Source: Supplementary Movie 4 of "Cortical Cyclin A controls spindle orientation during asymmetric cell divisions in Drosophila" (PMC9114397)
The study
The authors film dividing cells in the notum (dorsal thorax epithelium) of living Drosophila pupae. They study sensory organ precursor (pI) cells, which divide asymmetrically within the plane of the epithelium, and ask how the cell cycle factor Cyclin A, planar cell polarity and division orientation are related.

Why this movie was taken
It follows Cyclin A in ordinary epithelial cells surrounding a pI cell, for comparison with the sensory lineage. No mutation or treatment is listed; the genotype is pneurD-H2B::RFP; CycA::eGFP. Green is Cyclin A tagged with eGFP at its own gene; red is a histone marking the nuclei/DNA of sensory cells only (the legend says H2B::YFP, the genotype list H2B::RFP). Epithelial cells are recognised by having no red. The white arrow marks the epithelial cell to follow. Single panel, pupa 16-17 h after puparium formation, posterior to the right. 17 frames; the general methods give one z-stack every 3 min, but the interval is not stated for this movie. No clock or scale bar is visible in the frames seen.

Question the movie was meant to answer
Where is Cyclin A in an epithelial cell over time, and how does this compare with the neighbouring pI cell?

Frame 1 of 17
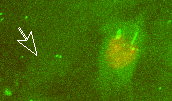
The pupal notum is a single-layered epithelium in which a few sensory organ precursors (pI cells) sit among ordinary epithelial cells. A pI cell divides within the epithelial plane, roughly along the anterior-posterior axis, under the guidance of Frizzled/Dishevelled planar polarity, and its two daughters take different fates. Cyclin A normally builds up through S and G2, activates Cdk1 to help drive mitotic entry, and is destroyed by the APC/C before metaphase. Because the eGFP sits on the endogenous protein, it reports both abundance and location. The movie asks whether an epithelial cell moves Cyclin A as its pI neighbour does.

The pI cell appears to be in interphase, most likely G2: its histone fills a broad, rounded nucleus with no condensed chromosomes, and Cyclin A fills the whole angular cell. Cyclin A signal is at least as strong over the nucleus as beside it. Cytoplasm above and below the nucleus in the projected stack could produce this, so the cytoplasmic location expected in interphase is not proved here. The thin rod on the posterior side is probably a first cortical pool: other work places Cyclin A at the apical-posterior cortex of pI cells from late G2 (PMC12084343), and an apical membrane smaller than the cell body would project inside its outline. The bright patch at the nuclear edge looks like two touching bodies, perhaps centrosomes, vesicles or granules.

Near the arrow, Cyclin A is faint and diffuse, so the epithelial cell's outline and phase cannot be read yet. The paired puncta nearby could be centrosomes, vesicles or autofluorescent granules.

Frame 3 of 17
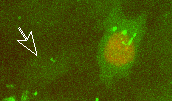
The pI cell stays in interphase, still rich in Cyclin A. Its histone signal remains diffuse in a rounded nucleus, without condensed chromosomes, and Cyclin A fills an angular cell that has not rounded for mitosis. The balance of Cyclin A over the nucleus and around it is essentially unchanged although the whole field has dimmed, so there is no sign of import, export or degradation.

The rod persists on the posterior side while changing angle slightly, so it is a lasting structure; its place and stability fit a pool on the apical-posterior cortex, with a fibre still possible. The bright patch beside the nucleus resolves into two bodies that move modestly apart. Separating centrosomes before prophase would do this, but so would drifting vesicles or granules.

The epithelial cell probably contributes the faint, diffuse Cyclin A patch just beyond the arrow, well below the pI cell's level. Its paired puncta spread and then come together again, which weakens a reading of steady centrosome separation there.

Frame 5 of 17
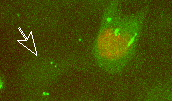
The pI cell is still holding in interphase, probably G2, with no shift of Cyclin A into its nucleus. Its histone stays spread through an uncondensed nucleus, the Cyclin A signal over that nucleus does not climb relative to the cytoplasm, and the cell keeps its tapering extensions rather than rounding. Nucleus and cytoplasm shift slightly together toward the anterior, so this is cell or tissue drift rather than nuclear migration. The posterior rod stays in place and thickens, as a growing cortical pool would.

One of the two bright bodies touches the nuclear edge and then moves away to the anterior side, while the other stays in a shallow notch in the nucleus. Their spacing grows. Centrosomes parting before prophase would do this, though the first body's excursion away from the envelope also suits a vesicle or granule.

The epithelial cell keeps its weak Cyclin A, without a distinct nuclear or cortical pool. Its paired puncta part again; repeated parting and rejoining fits mobile granules, but loosely paired centrosomes are possible. A similar faint patch at the posterior edge may be another epithelial cell containing Cyclin A.

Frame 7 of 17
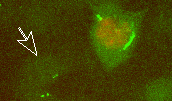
The pI cell builds up its posterior cortical pool of Cyclin A while still in late G2. The rod already present on that side lengthens and thickens, its area roughly doubling, and bends into an arc that follows the posterior margin. This shape identifies it as a crescent, probably a cortical pool held by the Frizzled/Dishevelled domain; in other work Dishevelled and its partner Meru are needed for Cyclin A there (PMC12084343). A fibre beside the nucleus now looks less likely, though the projection hides depth. The rest of Cyclin A stays spread through the cell without nuclear gain.

The pI nucleus becomes indented and its histone slightly uneven, though no chromosomes are resolved and the cell has not rounded, so mitotic entry is not established. One bright body can be followed to the anterior side of the nucleus, as a centrosome moving to a future pole would go; the other is lost among fainter spots.

The indicated epithelial cell keeps weak, diffuse Cyclin A with no comparable cortical arc. Near the posterior edge, a histone-negative cell shows a clearer rounded Cyclin A patch, either from accumulation or from moving into view.

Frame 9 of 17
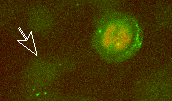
The pI cell is entering mitosis, probably in prophase. It loses its tapering extensions and rounds, while its histone draws into a smaller, coarser mass with two lobes, as expected of condensing chromatin. The arc of Cyclin A follows the newly rounded posterior margin, which strongly supports a cortical pool. That pool then thins and breaks into patches as Cyclin A over the nucleus rises to about one and a half times the cytoplasmic level, filling the space around and between the chromatin lobes. Nuclear import probably explains the rise, and release from the cortex may contribute, though the nucleus could also look brighter because the rounding cell is deeper there. Total Cyclin A does not fall, so destruction has not begun.

The histone-negative cell near the posterior edge shows a compact, rounded Cyclin A pool that spreads within one frame into a much larger, fainter haze. Dispersal of a nuclear pool at envelope breakdown would do this, and part of the haze probably lies outside the field, so the dimming does not by itself show destruction.

The indicated epithelial cell keeps weak Cyclin A, perhaps slightly more gathered, with no cortical crescent.

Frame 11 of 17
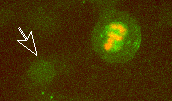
The pI cell moves through late prophase, carrying Cyclin A into its nucleus before the chromosomes fully compact. Cyclin A over the nucleus reaches roughly twice the cytoplasmic level, and by now the histone has gathered into thick, bright chromosome masses with Cyclin A still between them. The cytoplasm dims moderately while the cell's total Cyclin A stays level, so this is redistribution by nuclear entry, not early destruction, probably so that Cyclin A-Cdk1 can act there. The pool keeps a fairly sharp edge, so the envelope may still be partly intact. The posterior cortical arc shrinks to faint patches. For one frame a second bright body lies on the posterior side of the nucleus, opposite the anterior one. Together they lie roughly along the anterior-posterior axis, as centrosomes would, though neither is marked.

The indicated epithelial cell gathers Cyclin A into a more distinct rounded patch, without a crescent. Nuclear entry or rounding would do this, but no histone marks its nucleus. Another epithelial cell, anterior to the pI cell, forms a similar disc that then turns broader and dimmer within one frame while keeping much of its total signal, which fits dispersal at envelope breakdown better than outright destruction.

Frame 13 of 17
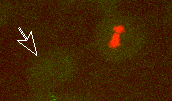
The pI cell breaks down its nuclear envelope and then destroys most of its Cyclin A as it passes through prometaphase. First the nuclear pool disperses almost evenly through the round cell, with faint patches remaining at the posterior cortex and no clear exclusion from the chromosomes. This step is mainly mixing: about four fifths of the total remains. One frame later only about a quarter of the late-prophase total is left, as a faint disc filling the cell, so this second step is loss, as expected from APC/C-driven degradation. Meanwhile the chromosomes draw into a bar roughly across the anterior-posterior axis, one arm still protruding at first. This near-metaphase plate implies a spindle within about twenty degrees of that axis, though the spindle is unlabelled.

The indicated epithelial cell briefly sharpens Cyclin A into a nucleus-sized disc, then spreads it over nearly three times the area at less than half the brightness, keeping most of its total. That resembles the pI cell's dispersal and suggests nuclear entry followed by envelope breakdown, with no cortical crescent seen.

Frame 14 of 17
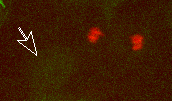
The pI cell passes through anaphase, with its single plate replaced by two compact chromosome masses, one anterior and one posterior. They lie at similar distances on either side of the old plate, so both sets have moved outward. Their axis runs within about ten degrees of anterior-posterior and nearly perpendicular to the former plate, confirming the inferred spindle direction. The last quarter of Cyclin A has now gone, leaving background around both sets. Most of its loss therefore preceded chromatid separation, as expected when APC/C destroys it early and later releases the sisters by degrading securin and Cyclin B. No posterior Cyclin A crescent remains. Cytokinesis cannot be judged without a membrane marker.

The indicated epithelial cell keeps a broad Cyclin A haze, somewhat weaker, with no cortical enrichment. If its envelope has broken down, it is in early mitosis about one frame behind the pI cell, with destruction incomplete. The bright rod appearing at the far anterior edge cannot be assigned to a cell.

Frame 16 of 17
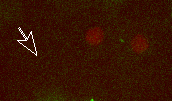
The pI cell has left mitosis, and its two daughters are rebuilding interphase nuclei. Their irregular chromosome masses first become smooth and round while moving slightly farther apart, then enlarge and dim as the chromatin decondenses. By position, the anterior daughter should be pIIb and the posterior pIIa, though no fate marker shows this. Cyclin A stays near background in both, with no sign of reaccumulation. One small Cyclin A-channel punctum appears between them in the current frame only. It could be a midbody remnant, but a passing granule is equally plausible.

The indicated epithelial cell loses its broad Cyclin A haze within one frame and does not regain it. Coming after the nucleus-sized disc and its dispersal, this fits mitotic destruction, though its chromosomes are unlabelled. It seems to share nuclear entry, dispersal and loss with the pI cell, but never shows the posterior cortical pool. The faint haze at the lower edge probably belongs to another epithelial cell.

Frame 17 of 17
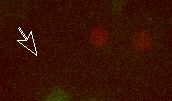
The two pI daughters continue into early interphase without rebuilding Cyclin A. Their nuclei stay smooth and round, swell only slightly, and carry an even histone signal, as expected of chromatin that has almost finished decondensing. Cyclin A stays near background in both, so the low state outlasts mitosis, consistent with APC/C-Cdh1 activity and little new synthesis. Both nuclei shift posteriorly, the anterior one a little more, so cell or tissue drift probably dominates. The punctum between them is gone; a midbody usually lasts longer, which favours a passing granule.

The indicated epithelial cell also stays empty of Cyclin A, supporting destruction over a brief focus loss, though no marker shows its daughters. Another epithelial cell at the lower edge strengthens its Cyclin A patch, by accumulation or by moving into view, so the empty cells are not explained by general signal loss. Overall, both cell types appear to share nuclear entry and then loss, but only the pI cell showed a posterior cortical pool.

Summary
Cyclin A activates Cdk1 to promote mitotic entry, then is destroyed. The frame interval is not stated. If this pI cell ran at the pace of the control pI cell filmed every 2 min in Supplementary Movie 1, frames here would be about 6-7 min apart rather than 3, so events are given by frame. The pI cell begins in interphase, probably G2, with Cyclin A throughout the cell and a thin rod on its posterior side (frames 1-5). The rod grows into an arc that follows the posterior cortex (frames 6-7) as the cell then rounds and its chromatin condenses (frames 8-9). Cyclin A then enters the nucleus while the arc shrinks to patches (frames 9-11), disperses around the chromosomes (frame 12), falls to about a quarter at the near-metaphase plate (frame 13) and is gone as chromosomes separate close to the anterior-posterior axis (frame 14). The daughters rebuild nuclei with little Cyclin A (frames 15-17). The indicated epithelial cell holds weaker, diffuse Cyclin A, gathers it into a nucleus-sized disc (frames 10-12), disperses it (frames 13-14) and has lost nearly all of it by frame 15, about one frame behind the pI cell.

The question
The movie answers this fairly well for location. In the epithelial cell, Cyclin A is faint and diffuse (frames 3-9), then gathers into a probable nuclear disc (frames 10-12), spreads (frames 13-14) and disappears (frames 15-16). The pI cell shows a similar sequence of nuclear entry, dispersal and loss, but adds a posterior cortical pool, present as a rod from frame 1, clearest in frames 6-9 and reduced to patches in frames 10-12. No such arc appears in the epithelial cell; one a third as bright as the pI arc would have stood out, so only a much weaker pool, or one outside the imaged depth, could be missed. Two other epithelial cells, at the posterior edge (frames 8-10) and anterior to the pI cell (frames 10-12), also turn a disc into a fading haze without a visible arc. Their nuclei and cortex are unlabelled, so nuclear entry and mitosis are inferred, and three cells in one pupa cannot establish a rule.

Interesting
First, the pI cell shows two to four times more Cyclin A than the marked epithelial cell (frames 5-12). It may make more or degrade it more slowly, although depth could contribute. I am moderately sure of the difference. Measure whole-cell eGFP across many G2 cells, with nuclear and membrane markers.

Second, the pI cell's total Cyclin A stays level while its nucleus gains and its cytoplasm and posterior arc lose (frames 9-11). Relocation, not synthesis or destruction, probably explains this, but whether the cortical pool itself enters the nucleus is unknown. Confidence is moderate. Photoconvert Cyclin A at the posterior cortex and follow it.

Third, two bright bodies lie near the pI nucleus in interphase; one can be followed to its anterior side, and both flank it for one frame in prophase (frame 10). A similar pair parts in the dsh1 pI cell of Supplementary Movie 7, which lacks the crescent. Cyclin A might associate with centrosomes, but vesicles or autofluorescent granules remain plausible. Confidence is low. Co-image a centrosome marker, and check the same channel in pupae lacking eGFP.

